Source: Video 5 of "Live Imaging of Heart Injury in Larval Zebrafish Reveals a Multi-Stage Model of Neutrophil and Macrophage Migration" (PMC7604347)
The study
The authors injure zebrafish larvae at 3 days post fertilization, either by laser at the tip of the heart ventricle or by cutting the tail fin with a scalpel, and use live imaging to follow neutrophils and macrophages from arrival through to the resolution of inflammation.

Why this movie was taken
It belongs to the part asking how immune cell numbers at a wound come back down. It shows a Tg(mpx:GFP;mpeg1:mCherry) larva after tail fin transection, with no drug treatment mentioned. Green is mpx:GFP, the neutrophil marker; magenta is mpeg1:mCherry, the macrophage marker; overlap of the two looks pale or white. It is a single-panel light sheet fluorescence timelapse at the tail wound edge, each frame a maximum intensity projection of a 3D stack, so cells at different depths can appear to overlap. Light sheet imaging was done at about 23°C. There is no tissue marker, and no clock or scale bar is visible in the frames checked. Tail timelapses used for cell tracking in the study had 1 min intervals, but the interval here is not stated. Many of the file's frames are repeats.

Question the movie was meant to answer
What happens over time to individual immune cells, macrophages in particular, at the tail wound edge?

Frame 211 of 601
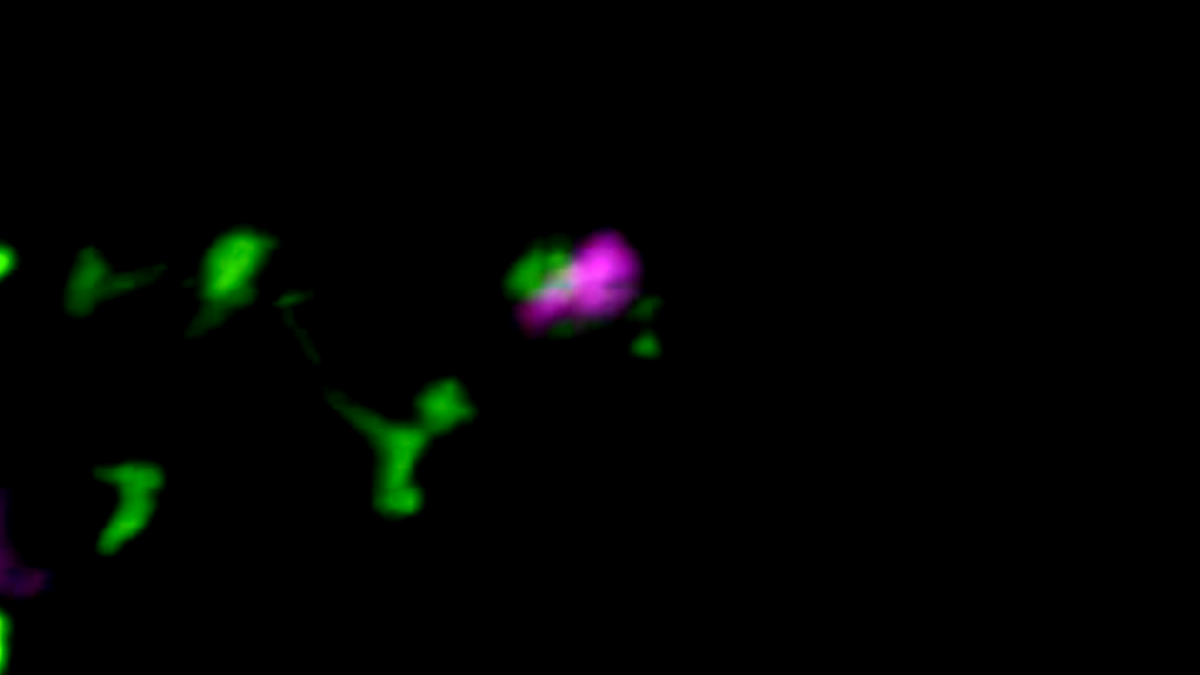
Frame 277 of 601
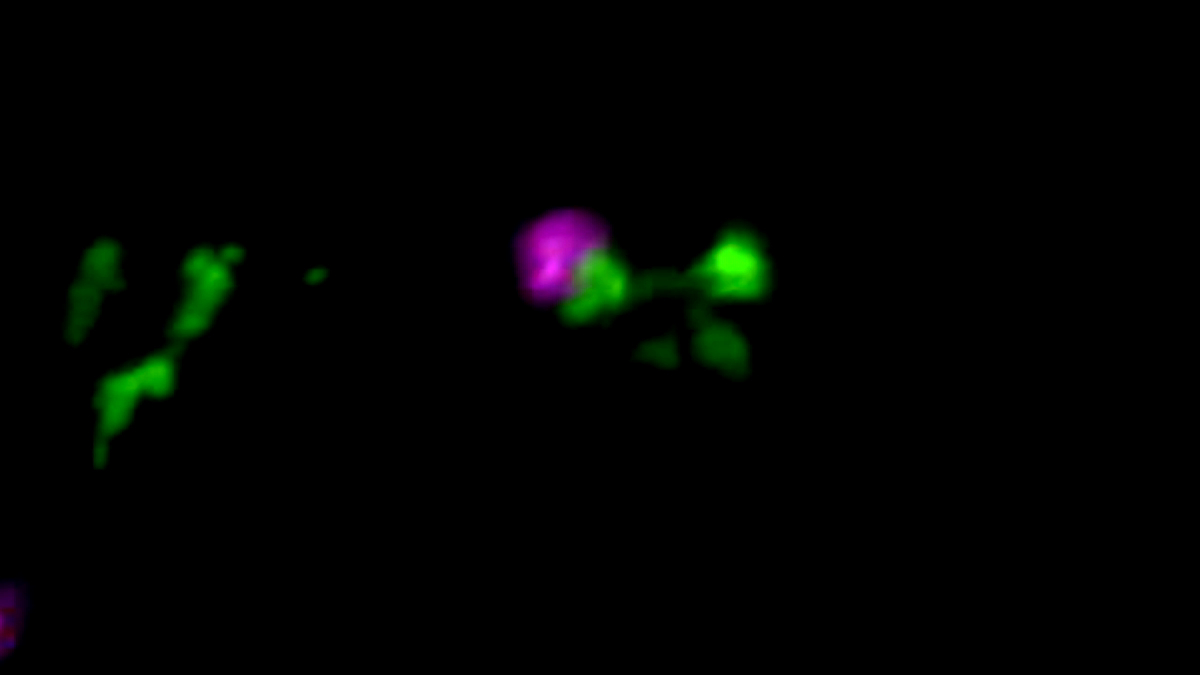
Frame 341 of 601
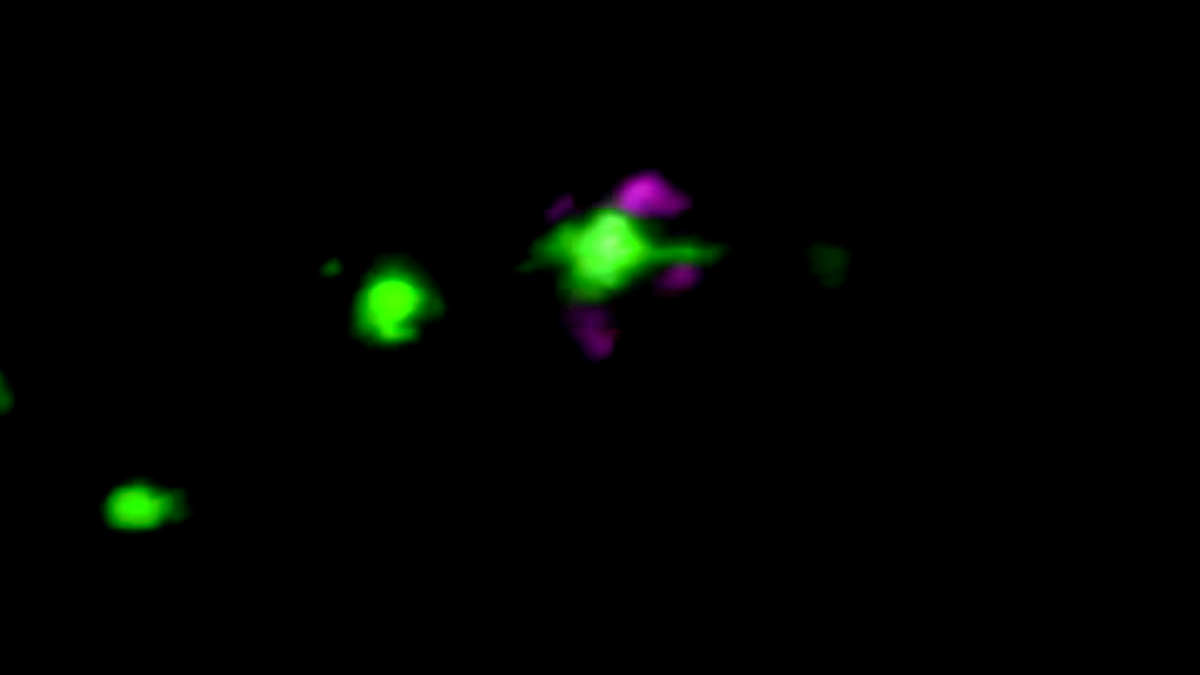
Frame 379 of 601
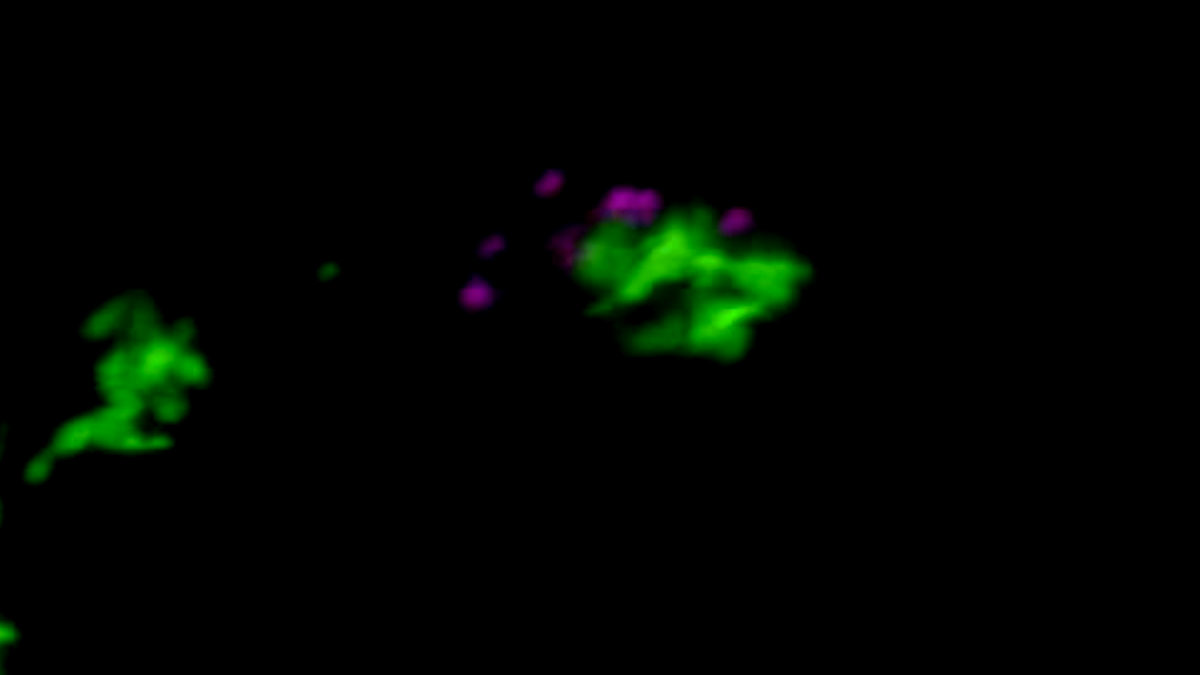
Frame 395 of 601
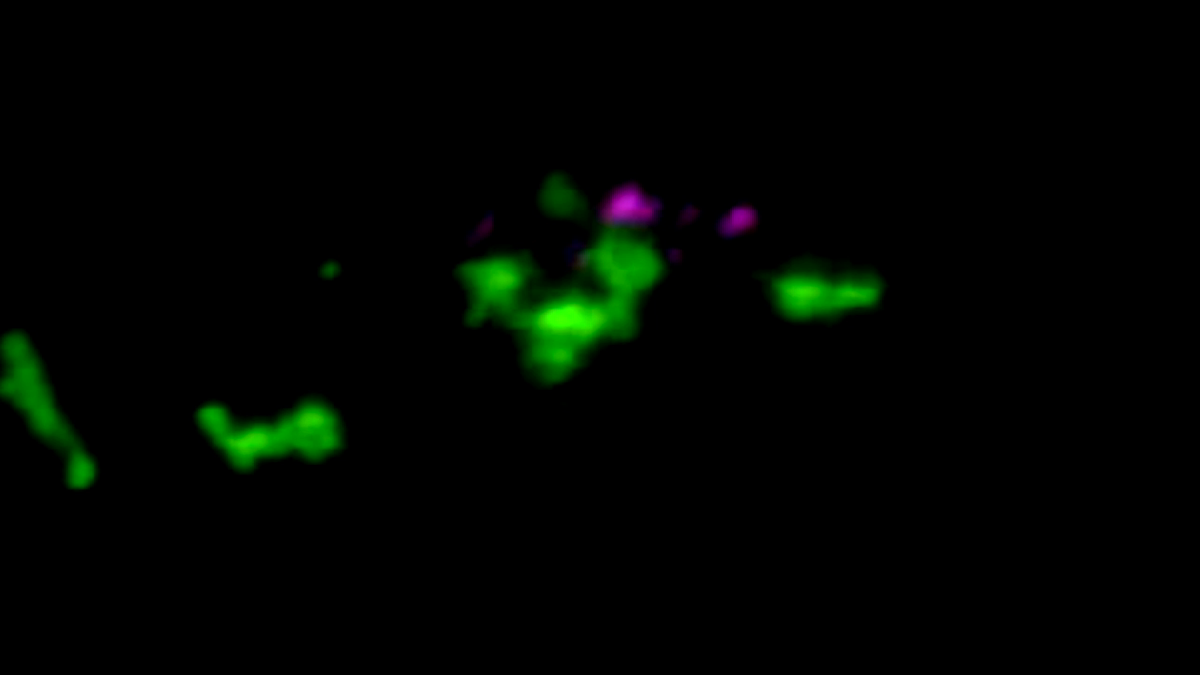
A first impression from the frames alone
Neutrophils crowd the macrophage before it fragments. Frames: mpx:GFP lies on or under the macrophage at 224-277, neutrophils flank and squeeze it at 293-321, and separate pieces surround a bright neutrophil core at 335-341. The crowding comes after rounding but before break-up. Inference: neutrophils may sense early death, or may pull the weakened cell apart; the order is visible, the cause is not.

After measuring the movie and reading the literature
Neutrophils gathered on one macrophage before it broke
At a cut zebrafish tail, one macrophage met a stationary neutrophil, rounded up, and was covered by more neutrophils shortly before it broke into pieces, but two other macrophages in the paper's movies broke up or vanished without such a lasting pile-up first (1 of 3), so what the neutrophils contribute is untested.

Of three macrophages that broke up or vanished in the paper's tail movies, one (this one) was crowded by neutrophils for a sustained period first. The crowding is real; its cause and its effect are untested. Deciding them needs a membrane-integrity dye, depth, neutrophil removal and many cells, none available here.

The event starts earlier than the first reader thought. At frames 97-111 a green neutrophil sits still beside two green specks. A branched macrophage reaches toward it, an arm overlaps green signal at 109, and by 113-117 it lies against the neutrophil and draws in. Contact precedes rounding. From 229 to 281 a modest green patch stays with the rounded macrophage. It may be an engulfed or attached neutrophil, or successive visitors; a projection cannot tell.

From 285 to 319 more green gathers. GFP within 20 µm averages 236 µm², up from 111, while control positions average 16 and frame-wide green hardly changes. The macrophage then breaks: two pieces at 323, four by 341, with mCherry falling. The gathering outlasts the break and thins after about 410.

Several results go against a causal reading. Comparable crowding at 217-225 (173-190 µm²) was followed by no break, and mCherry stays steady until 319, so early leakage is not seen. At 229-281 the nearby GFP lies inside the control range. In Video 4, same larva, a second macrophage survives earlier contacts, is nearly untouched at 649-661, and breaks after one neutrophil passes over it. In Video 13, a different recording, a macrophage turns irregular and its signal is lost within about three minutes; neutrophils fill the spot afterwards, though leaving the volume is possible. Order varies: before, at, and after.

My best guess, about even odds, is that neutrophils are drawn to a spot already holding a still neutrophil, debris and a failing macrophage. Failure after neutrophil uptake, and damage by neutrophils, remain open.

The nearest paper I opened, PMC8298094, shows swarms in this wound forming around a rounded, non-motile pioneer neutrophil amid debris. What is left as new is one macrophage at such a spot, crowded while whole and then breaking. The source paper reports macrophage death at the tail, but I found no mention of crowding in the text passages, the supplement text, or Figures 2 and 7. Figures 1, 3-6 and 8 were not opened. This is a new instance of a known behaviour, on one cell.

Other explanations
1. Neutrophils damage or pull apart a weakened macrophage (about 15%). For: elongated neutrophils flank it at 293-323 and pieces appear round a green core; in Video 4 a neutrophil overlies the cell one or two timepoints before pieces appear. Against: Video 13 cell lost while GFP nearby was low, though neutrophils flank it at 53; Video 4 cell survives earlier contacts; so does the Video 5 cell at 217-225. Fragment tracks were not made.
2. Uptake of the neutrophil makes the macrophage fail, crowding secondary (about 20%). For: contact at 109-217 precedes rounding, green persists beside or in it, a green core with mCherry shows at 331-341. Against: inside versus on top is undecidable; the green changes side and brightness, so it may be several cells in turn.
3. Chance overlap in projection as neutrophils accumulate (about 12%). For: depth is lost, one cell, 229-281 GFP within 20 µm lies inside the control range. Against: ring above null at all timepoints 229-409 and 285-319 GFP above the control maximum on average (236 against 175).
4. Bleed-through, zoom or splice artefact (about 3%): bleed-through zero where measured, freeze and zoom precede the window.

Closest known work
Nearest opened: PMC8298094 (passages only). Same: zebrafish tail wound, mpx:GFP, neutrophils gathering round a rounded non-motile pioneer neutrophil amid debris. Differs: centre is a neutrophil; my macrophage word search returned only data-section and reference-list hits. Left as new: one macrophage sitting at such a spot, crowded while whole, then breaking.
PMC7372224 (opened, passages only): neutrophil calcium flux on contact with necrotic tissue or fluxing pioneers in laser wounds; cites macrophages cloaking wounds to prevent swarming. No dying macrophage centre in passages read.
PMC1716176 (not opened; title and abstract opening): neutrophils helping clear apoptotic cells and debris in mouse lung.
PMC7604347 (source, opened): macrophage death reported, crowding not found.
Lämmermann 2013 seen only as a citation. My six searches... four returned before, two after the first round cover only open PubMed Central abstracts.

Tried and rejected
The reader's 'after rounding' was corrected: first contact precedes rounding. Counts of touching green objects failed because neutrophils merge; area used instead. The region tracked after about 475 is residual debris under a neutrophil, so its 0.52 overlap was not used. Another macrophage (451-589) stays mostly whole, splitting in the mask only at 503 and 559, with ring contact 0-0.25: a contrast, not a proof. The green ring at Video 4 589-610 lies mainly beside the macrophage. Video 4 mCherry is blocky and fluctuates before 664 as well, so its loss there may be a focus or stack-edge effect. Not done: neutrophil tracking, fragment tracking, random-encounter modelling. One zoom-fit pair and the first zoom script failed and were not used.

